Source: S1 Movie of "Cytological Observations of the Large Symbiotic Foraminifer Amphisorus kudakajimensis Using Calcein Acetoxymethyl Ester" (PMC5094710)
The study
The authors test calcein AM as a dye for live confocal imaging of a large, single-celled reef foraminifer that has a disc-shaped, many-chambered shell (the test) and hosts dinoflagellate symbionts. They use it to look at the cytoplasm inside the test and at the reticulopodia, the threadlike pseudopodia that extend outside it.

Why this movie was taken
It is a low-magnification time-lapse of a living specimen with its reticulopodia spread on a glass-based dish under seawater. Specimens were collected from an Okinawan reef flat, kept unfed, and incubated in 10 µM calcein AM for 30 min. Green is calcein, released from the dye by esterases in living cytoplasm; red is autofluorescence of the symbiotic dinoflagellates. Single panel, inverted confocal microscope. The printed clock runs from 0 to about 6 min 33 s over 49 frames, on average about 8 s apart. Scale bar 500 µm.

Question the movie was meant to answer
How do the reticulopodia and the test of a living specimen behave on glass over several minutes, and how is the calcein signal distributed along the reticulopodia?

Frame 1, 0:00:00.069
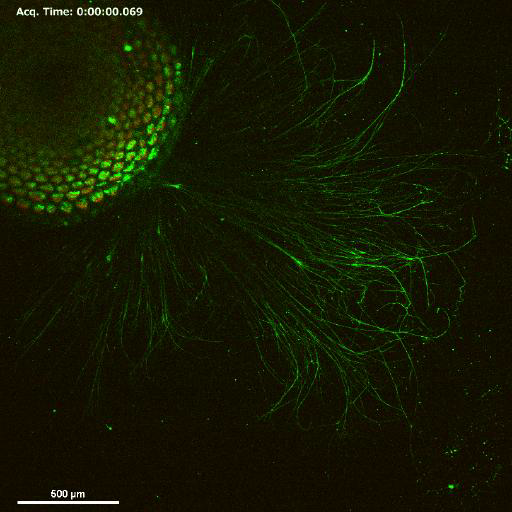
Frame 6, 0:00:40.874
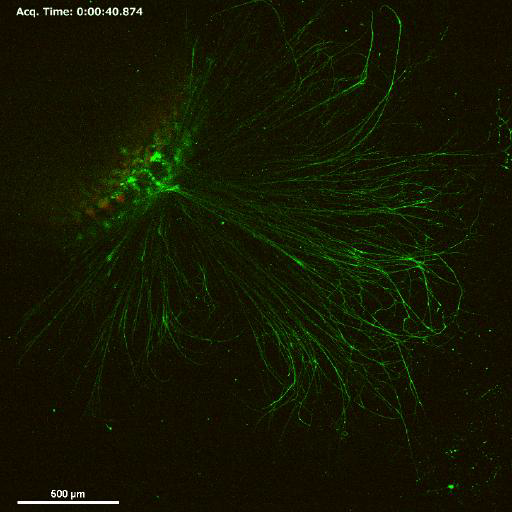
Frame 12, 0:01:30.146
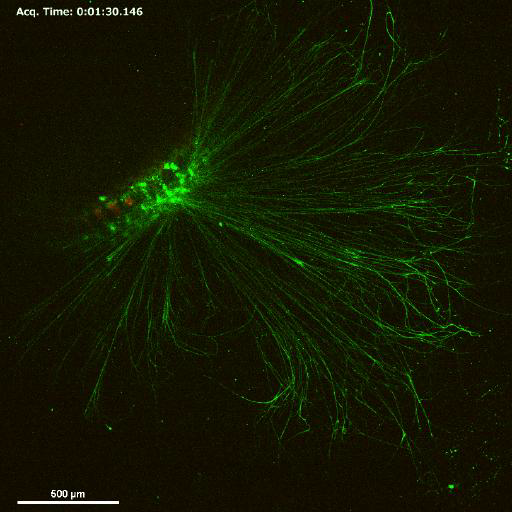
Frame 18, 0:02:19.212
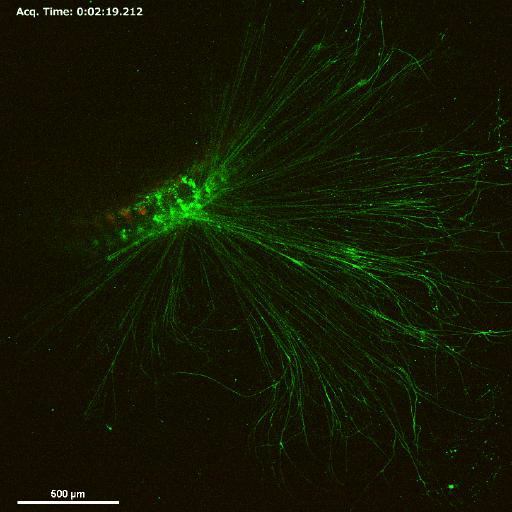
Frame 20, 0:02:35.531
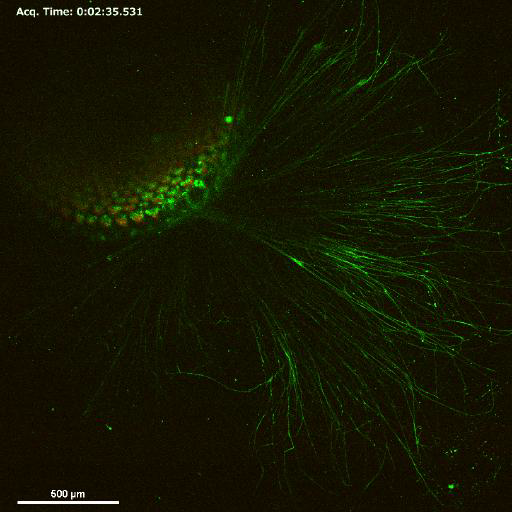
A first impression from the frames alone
The cell rears up, drops and rears again, like a stick-slip cycle run by its anchored net. Seen: the disc loses focus from the far side while the net-facing rim and distal threads stay sharp, standing nearly on edge by about frame 12. It comes back fully into focus over roughly frames 19-21, then loses focus again from the far side from frame 40 onward. Rising takes about 40-80 s and falling about 8-16 s. Distal knots do not move during the fall. Inference: the net stores tension slowly and loses it abruptly, so the heavy test behaves like a relaxation oscillator. Only one fall and two rises are recorded, so a regular cycle is not shown. The background does not say why a disc-shaped reef species would repeatedly stand on edge; righting, climbing or gripping in crevices are guesses.

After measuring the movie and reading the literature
A disc-shaped foraminifera stands, drops and tilts again
In one movie of one specimen, a disc-shaped single-celled reef organism being hauled across glass by its pseudopod net stands on its rim for about a minute and a half, goes flat within about 16 seconds, and later begins to tilt up again; why it drops is not known.

What cannot be tested comes first. This is one specimen, one movie and one drop, sampled every 8 s from below. There is no side view, no force measurement, no cutting or drug treatment, and none of the other movies can show the event. The cause of the rise and of the drop is therefore open.

The movement itself is real. The disc is already tilted in frame 1, near edge by about frame 8, stands until frame 19, is part lowered in frame 20 and flat in frame 21, and starts to tilt again from frame 39. Three of three debris specks on the glass hold their brightness and place through the drop, so focus and stage did not change. While upright, the rim wall and its apertures face the objective, which defocus alone could not give.

The first reader's outline needs correcting: there are two long rests, about 90 s standing and 140 s flat, and the second rise has reached only about 30 degrees at the end (rough). No cycle is shown.

Does stored tension snap? The evidence is mixed. Against a snap: six of six distal knots move 1 px or less at each step of the drop; the single rim landmark that can be followed moves forward from frame 19 to 20; frame 20 shows an intermediate attitude; and the disc had been standing still in posture for 90 s. For a release: distal threads straighten before the drop (radiality 0.49 to 0.91), bend slightly more for some frames afterwards (0.19 to 0.21-0.25 rad per 14 px), and the disc edge retreats on two of three rays. Dimming and the change of posture confound both of these, so I no longer claim that the net stays taut or that nothing slips.

What is seen is that the rim is drawn toward the net while rising, standing, flat and re-rising, at roughly 0.9, 2.1, 3.3, 2.7 and 2.2 um/s. I favour ordinary towing by an anchored net, with disc attitude changing on the way. That the net does the lifting, and that the lowering is braked, are inferences; the free-topple time is my estimate. A current tipping an unstable disc remains possible.

The paper shows this specimen flat and vertical in Fig 2 and says the apertures were imaged when it adhered upright. It does not describe the transitions. The nearest other paper opened tracks crawling at 10 min intervals in another species. What is left as new is the timing of one posture change during towing. A side view at one frame per second in several specimens, with threads cut while the disc stands, would decide.

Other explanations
1. Stick-slip or tension release (first reader): about 0.22. For: fall faster than rise; threads straighten before it (radiality 0.49 to 0.91); bending 0.19 to 0.21-0.25 afterwards; edge retreat on 2 of 3 rays. Against: about 90 s plateau before the drop; 6 of 6 distal knots do not recoil; the one rim landmark moves forward, not back, from f19 to f20; the drop passes through an intermediate attitude. With 1 drop, an oscillator is not shown. Loss of adhesion right under the rim is untested.
2. External disturbance (current, vibration, light) tipping an unstable disc: about 0.15. For: single event. Against: specks do not shift, and tilting resumes later. A current would not move stuck specks.
3. Refocus or stage shift: below 0.03, specks constant.
4. Experimenter handling: below 0.05; the Methods mention upright observation, but here the disc tilts gradually over several frames.

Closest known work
Nearest: PMC5094710 (opened), the same specimen flat and upright as stills, with glass-attached bright spots. Left as new: the timed transitions between the two postures (1 drop, 2 partial views of rising) and the continued advance of the rim.
PMC7889916 (relevant passages opened): Haynesina germanica crawling by time-lapse at 10 min, cited speeds about 2-4 mm/h on glass. Same: foraminiferal locomotion. Differs: species, coarse sampling, no disc attitude or net.
Ten searches listed no paper whose title or opening describes a disc rearing or dropping; those were not opened. Older closed literature on foraminiferal behaviour was not reachable, so absence is weak evidence.

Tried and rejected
Refocus and stage drift rejected. Instantaneous mid-scan snap tested by row-wise signal: graded, so neither snap nor smooth fall is proved. My earlier statement that threads do not slacken is withdrawn: the reference-free retest shows slightly more bending after the drop, confounded by dimming. My earlier statement of no backward step is narrowed to the one rim landmark up to frame 20; edge-based measurement is mixed. Knot tracking null has a positive control, since the same method follows the moving rim. Ellipse angles in f21-25 rejected, f47-49 rough. Proximal sharpness after f27 discarded because the disc enters the box. Earlier rotation figure of about 30 degrees is replaced by 19 plus up to 12. Scale-bar reading of 600 corrected to 500 um.

